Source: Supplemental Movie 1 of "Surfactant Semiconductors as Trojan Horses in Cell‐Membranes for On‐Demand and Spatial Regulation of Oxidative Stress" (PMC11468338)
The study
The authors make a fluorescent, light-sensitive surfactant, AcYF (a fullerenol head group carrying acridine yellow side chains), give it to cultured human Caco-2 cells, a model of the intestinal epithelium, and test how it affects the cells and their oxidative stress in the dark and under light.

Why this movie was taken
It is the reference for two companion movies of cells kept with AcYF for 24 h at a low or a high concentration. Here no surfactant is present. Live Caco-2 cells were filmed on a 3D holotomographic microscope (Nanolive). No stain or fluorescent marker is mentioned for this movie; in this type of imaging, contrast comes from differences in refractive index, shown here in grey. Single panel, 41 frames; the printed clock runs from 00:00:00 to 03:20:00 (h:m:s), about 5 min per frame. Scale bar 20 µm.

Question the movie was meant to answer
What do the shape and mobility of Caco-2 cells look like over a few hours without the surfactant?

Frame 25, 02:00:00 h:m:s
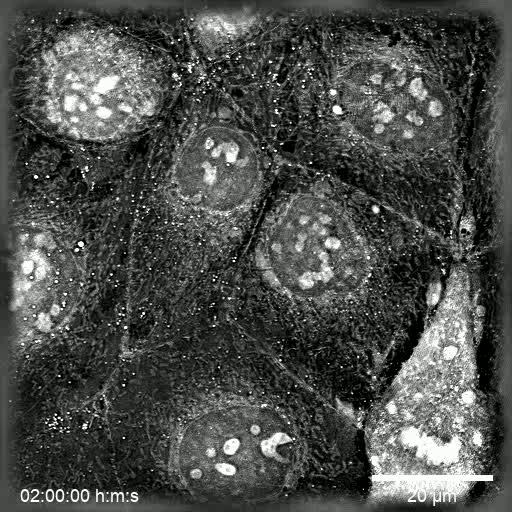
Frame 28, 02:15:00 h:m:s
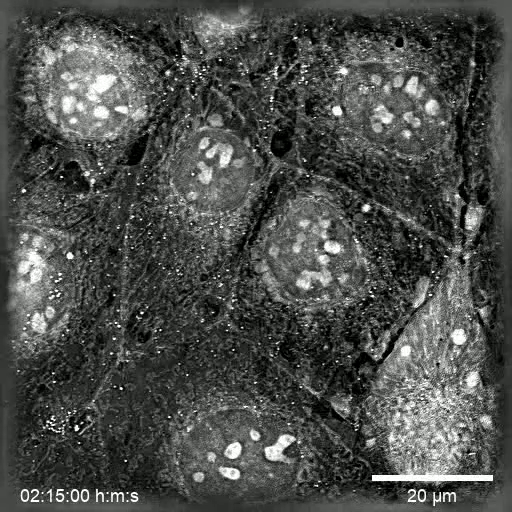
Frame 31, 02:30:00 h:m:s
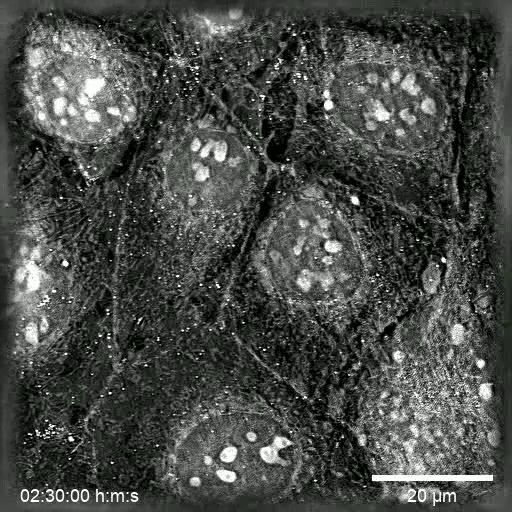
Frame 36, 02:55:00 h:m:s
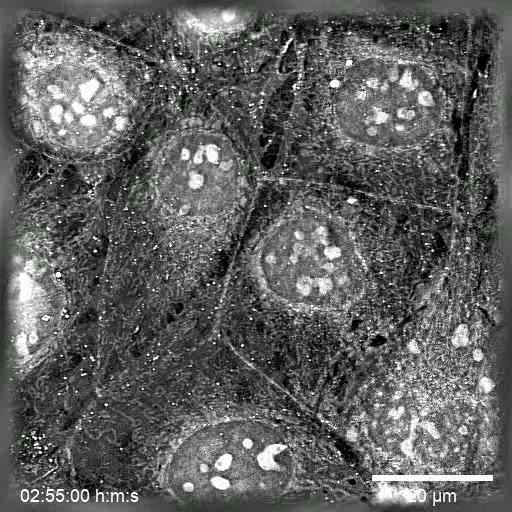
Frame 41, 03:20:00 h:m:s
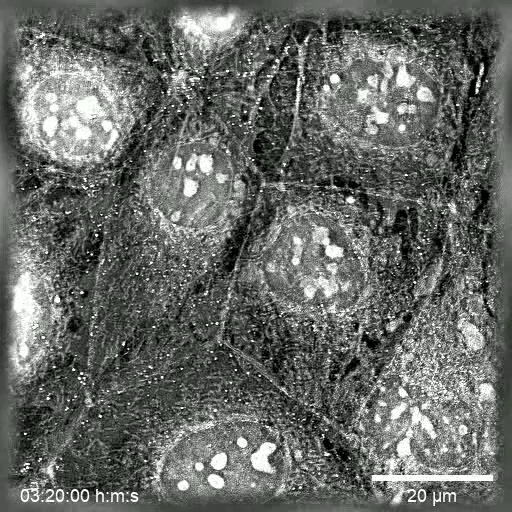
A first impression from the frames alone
The daughter nucleus may inherit its cleft from the arc shape of the anaphase chromosome set. Seen: at 02:05 the chromosome set is a saturated arc, hollow toward the cell's tapered end. From about 02:55 to 03:20 the new nuclear region is indented by granular cytoplasm from that same side, between two smooth lobes. The branched nucleolar group points into the indentation. Known: anaphase sets curve around the spindle pole, and nucleoli can associate with envelope folds. Inference: the pole-side hollow was never filled, so the envelope sealed around a curved chromatin mass and nucleoli then assembled along the cleft. This would make the 'lobed or double' nucleus a shape memory of anaphase rather than a segregation error. The link across 02:10 to 02:50, when no rim is visible, is not proven.

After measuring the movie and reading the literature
Dividing cell's curved chromosomes precede a notched nucleus
In 1 untreated Caco-2 cell the separating chromosomes formed an arc hollow on one side and the new nucleus later had a shallow notch on that same side, but whether the arc caused the notch is untested and a notched nucleus in another film had no visible arc before it.

First, what speaks against the idea. Whether the curved chromosome set caused the notch cannot be tested in this film: it has one plane, no envelope or centrosome marker, and one daughter in view. The one test that could be run elsewhere failed. In Movie 2 a daughter nucleus became kidney-shaped, yet its chromosome set had a flat pole-side edge; in Movie 3 no stable outline was obtained. So the full sequence is seen in 1 of 1 daughter here and in none of the two other movies.

When a cell divides, each set of chromosomes is pulled towards a spindle pole and wrapped in a new envelope. The first reader proposed that the form of the set survived as a cleft in the nucleus.

Both end points are real in this daughter. At 02:00-02:05 the set is an arc 9-10 µm across, hollow towards the tapered end by 1.5-5 µm. From about 02:35, when nucleoli mark the new nucleus, coarse cytoplasm dips into its border within about 1 µm, sideways, of the earlier hollow. The dip is 1.5-3.1 µm deeper than a straight line between its shoulders in 10 of 10 frames, so it is not simple tilt. The mother's nucleus was a smooth dome on this side.

The description was too strong. The left shoulder is firm, the right weak: 0.4-2.7 µm, in only 6-9 of 10 frames, and zero or negative in several frames of a narrower measurement. It is a lopsided kidney. The nucleolar branch point lies about 3 µm to the left of the deepest point.

While no rim is visible (02:15-02:30) the border bows inward on the left only. That is compatible with a hollow that was never filled, but also with organelles holding the nucleus back. The nucleus doubles in width meanwhile, so it certainly reshapes. The Movie 2 nucleus, with droplets in its hollow, favours organelles; it looks oval an hour or two later. I give shape memory 40%, organelles 35%, overlying cytoplasm 15%, two nuclei or mis-segregation 10%.

The source paper does not discuss nuclear shape after division. The principle is published in perturbed cells: sets bend around persistent poles and misshape daughter nuclei and nucleolar layout when Aurora A is blocked, and excess TPX2 gives doughnut nuclei around the centrosome. What remains is one mild, unproven example in an untreated cell, of modest interest.

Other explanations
1) Organelles on the pole side (centrosome, Golgi, microtubules) press into or hold back the growing nucleus, with no memory of the arc: about 35%. For: the granular cap always sits there; a kidney-shaped Movie 2 nucleus (frames 48-58, 10 min each) holds a droplet cluster in its hollow without a hollow set before it; notch depth grows slightly late. Against: slight left inward bow already at 02:15-02:30. 
2) Two closed nuclei or a mis-segregated lobed nucleus: about 10%. For: a nucleolar stem and a curved line suggest two lobes. Against: one continuous arc, no lagging mass seen in frames 25-26; one plane only. 
3) Granular cytoplasm overlying a smooth oval nucleus: about 15%. For: in Movie 3 granules overlie the nucleus and then clear. Against: a left shoulder with nucleoli beside the cap in late frames.

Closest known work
Nearest: PMC12669695 (opened in part; EMBO J 2025). Same: segregated chromosome sets bend around the poles, giving misshapen early-G1 nuclei with displaced nucleoli and no segregation errors. Differs: needs Aurora A inhibition, depletion or a NuMA mutant; HeLa, U2OS, HEK293, RPE1; controls differed significantly in circularity and solidity. 
PMC7072206 (opened): excess TPX2 gives doughnut telophases and nuclei, often with the centrosome in the hole; Golgi and stable microtubules as obstacles. Perturbed RPE-1. 
PMC4350100 (opened): YB-1 loss gives lobulated nuclei through telophase microtubules; less close. 
PMC6912651 (title and opening only): label-free tomography of mitotic chromosomes. 
Left as new: only a single mild, label-free example in 1 unperturbed Caco-2 daughter.

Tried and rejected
Texture maps by eye in frames 28-31 (too noisy). Median-filter outlines (uninformative). Bottom-centre nucleus as a second control (both signs, box missed border). Signed-rank tests over frames not used as evidence, since frames of one cell are not independent. Arc in other movies: flat in Movie 2, unstable outline in Movie 3, saturated in Movie 2's first division. Eight literature searches found no unperturbed pole-side notch; they match titles and abstracts only, so this is weak evidence of absence.

